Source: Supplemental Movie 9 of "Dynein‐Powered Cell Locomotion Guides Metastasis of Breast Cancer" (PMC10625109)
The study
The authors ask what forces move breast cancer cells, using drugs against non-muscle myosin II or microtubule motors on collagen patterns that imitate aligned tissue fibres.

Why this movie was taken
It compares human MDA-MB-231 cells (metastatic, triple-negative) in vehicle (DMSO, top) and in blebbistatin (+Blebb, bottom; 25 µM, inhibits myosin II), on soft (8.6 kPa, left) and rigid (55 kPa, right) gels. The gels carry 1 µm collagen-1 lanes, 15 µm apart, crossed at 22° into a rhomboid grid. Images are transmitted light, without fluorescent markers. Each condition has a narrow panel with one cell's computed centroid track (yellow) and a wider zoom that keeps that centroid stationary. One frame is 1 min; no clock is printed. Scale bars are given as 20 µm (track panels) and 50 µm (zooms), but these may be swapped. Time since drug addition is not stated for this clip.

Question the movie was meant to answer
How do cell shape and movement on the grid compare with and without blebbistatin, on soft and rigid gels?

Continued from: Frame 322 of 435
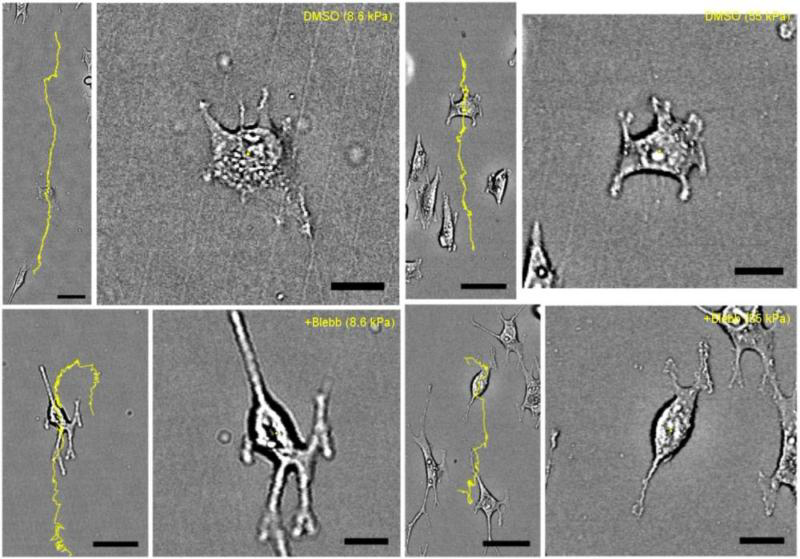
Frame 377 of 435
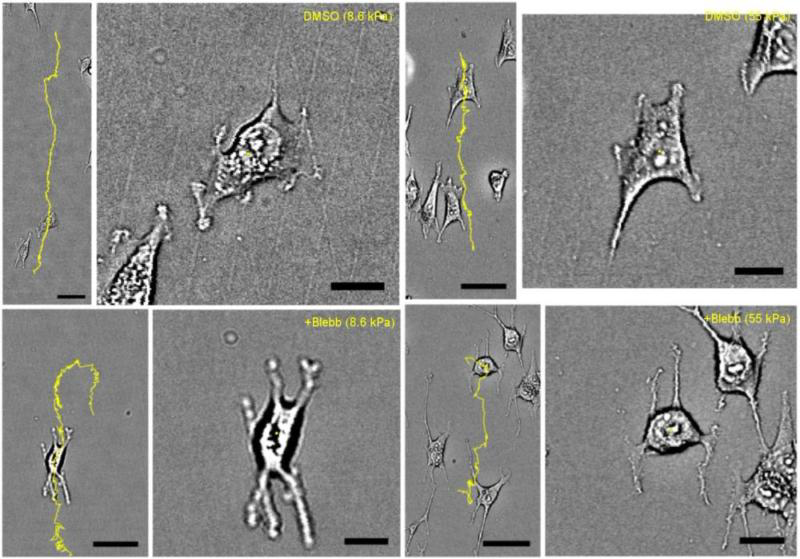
With myosin II inhibited, arms are replaced one after another rather than permanently lost. On soft gel, the treated cell's long rear arm shortens to a stub within about six minutes, much of it in one, and a side arm straightens and lengthens as its replacement. That arm later shortens to a stub too, but two knobbed processes regrow within nine minutes. The body meanwhile aligns with its opposite arms and advances about 45 µm along its path, so arm turnover now accompanies directed travel.

On rigid gel, the treated cell's single axis proves temporary. Its tail stretches into a rod as the body advances, then lets go, bends and swings against the body, and is reduced to a stub within about six minutes. The body becomes compact and thin, beaded arms extend rearward from both corners, possibly because weak cortical tension does not suppress side protrusions.

Vehicle cells instead gather their rear corners. On rigid gel, one corner is drawn into a long, anchored taper while the other is absorbed, though a corner later returns. On soft gel, rear prongs reduce mainly to one peak, and the front shifts to another lane near an approaching neighbour.

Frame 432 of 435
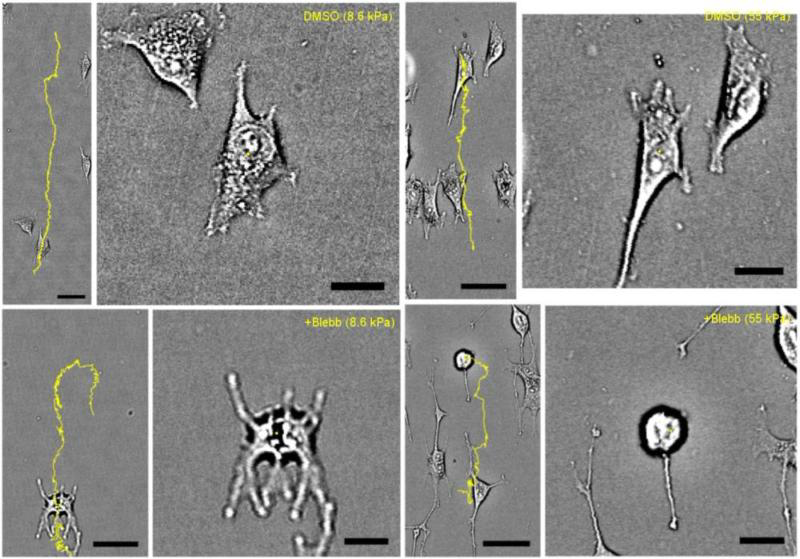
Even with myosin II inhibited, the treated cell on rigid gel rounds up. It withdraws its front arms within about nine minutes, is briefly stretched sideways between its rear arms, then loses most remaining processes over roughly forty minutes, leaving a refractile sphere on one thin tail. This could be entry into mitosis or adhesion loss; no division is visible. Mitotic rounding normally combines actomyosin tension with osmotic swelling (PMC7423972), so swelling and adhesion disassembly could round it without full myosin tension.

On soft gel, the treated cell draws its rear down to one long arm as it advances, then that arm collapses to a stub within about three minutes. Several rear arms regrow while the front holds branches separated by concave edges. The body still gains about 50 µm, at least as much as either vehicle cell in this time, so lasting clearance of arms is not required for travel.

Vehicle cells consolidate instead. On soft gel, the cell passes its oppositely moving neighbour, loses its side arm within about two minutes and merges two rear prongs into one taper. On rigid gel, the left flank corner is absorbed as the tail lengthens and front prongs multiply, consistent with myosin II suppressing side extensions, though one corner remains.

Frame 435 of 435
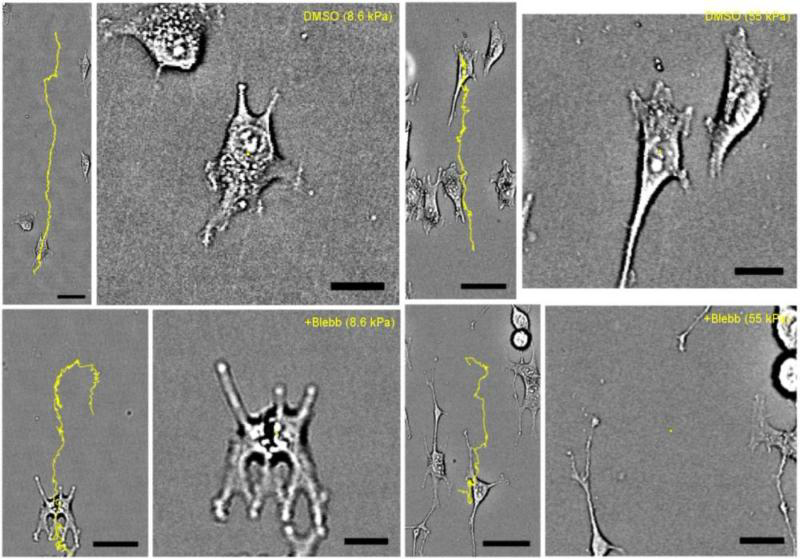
The treated cell on rigid gel detaches. Its last tail, straight and apparently still anchoring it, bends within one minute. By the next, the sphere has jumped toward a round neighbour with no tail visible, too far to have crawled. The final displacement is therefore drift, not migration. Drug-weakened adhesions could explain this, but mitotic cells in culture also detach easily, so the release does not show what rounded the cell; mitosis or injury remains possible.

With blebbistatin on soft gel, one rear arm lengthens while the others and the branched front persist.

On soft gel, the vehicle cell undoes some of the consolidation I described: a second rear prong grows and the main taper shortens, mostly in the last minute, leaving two similar rear points. Its neighbour's pointed rear also retracts within that minute to a blunt edge, consistent with adhesion release under myosin II tension. On rigid gel, the vehicle cell keeps its front prongs and taut tail.

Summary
MDA-MB-231 cells cross this grid by extending actin-driven protrusions, gripping collagen lanes and releasing older attachments. Myosin II probably coordinates release by tensioning the cortex between adhesions.

Over about 7 h, vehicle cells repeated one cycle: advance, stretch a tail, gather the rear corners, release, then form a new tail. They stayed compact, with a pronged or ruffling front, and travelled nearly straight along the grid's long axis (frames 1, 80, 196, 435).

With blebbistatin, cells extended thin, branched arms and replaced lost ones. On soft gel, the tracked body separated from a touching partner; their bridge broke by 160 (2.7 h). It turned and later advanced along the grid while still branching, at about 0.9 µm/min near the end. On rigid gel, the cell was held among opposing arms and sped up when its tail released by 267 (4.4 h). It became a spindle by 322 (5.3 h), grew new arms by 377, rounded by 432 (7.2 h) and detached at the end.

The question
The movie answers partly. In these examples, vehicle cells remain compact, bridge neighbouring lanes and follow straight tracks on both gels (1, 196, 435). Treated cells become dendritic, with small bodies and long arms, and turn or stall more (80, 196, 435). Another movie of this study shows compact cells becoming dendritic within about half an hour of adding blebbistatin, so this shape is credibly a drug effect; related work found it on soft and stiff collagen grids alike and linked such arms to Arp2/3 (PMC6244288). Blebbistatin does not abolish protrusion, arm release or directed travel (160, 267, 322). The 15 µm lane spacing shows that the two scale-bar labels are swapped. Net travel to frame 430 was then about 380 µm (vehicle, soft), 200 µm (vehicle, rigid), 110 µm (treated, soft, after turning) and 140 µm (treated, rigid). Treatment dominates shape; in travel, the two vehicle cells already differ about twofold. One tracked cell per condition and unknown drug timing prevent firm comparison of speed or stiffness. The last part of the rigid treated track belongs to a rounding cell, not a crawling one.

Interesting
1. Anchors may gate movement without full myosin activity. The rigid treated cell, almost still for half an hour, moved when an oblique arm let go (160), and sped up to about 1.5 µm/min when its tail collapsed (262–280). Release timing is clear, causation moderately so; a following neighbour also touched that tail. Freed tails fold in vehicle too (16), so folding does not identify weak contractility. Sever arms by laser and measure recoil and traction.

2. Treated cells keep smooth concave edges between arms (196 rigid, 435 soft). Membrane tension or residual myosin could maintain them, so such arcs do not prove normal contractility. The shape is clear, the cause unknown. Measure membrane tension with tethers, image phosphorylated myosin light chain, and compare myosin IIA and IIB knockdowns.

3. Two rounded treated cells detached: a neighbour on soft gel (179–185) and the tracked cell on rigid gel (434). Weakened adhesion could limit migration under blebbistatin, but mitosis or injury could also explain this, and round cells are also common in vehicle. Detachment is likely, a drug effect uncertain. Count detachments across many cells in both treatments, using paxillin, chromatin and viability markers, with inactive (+)-blebbistatin as a control.

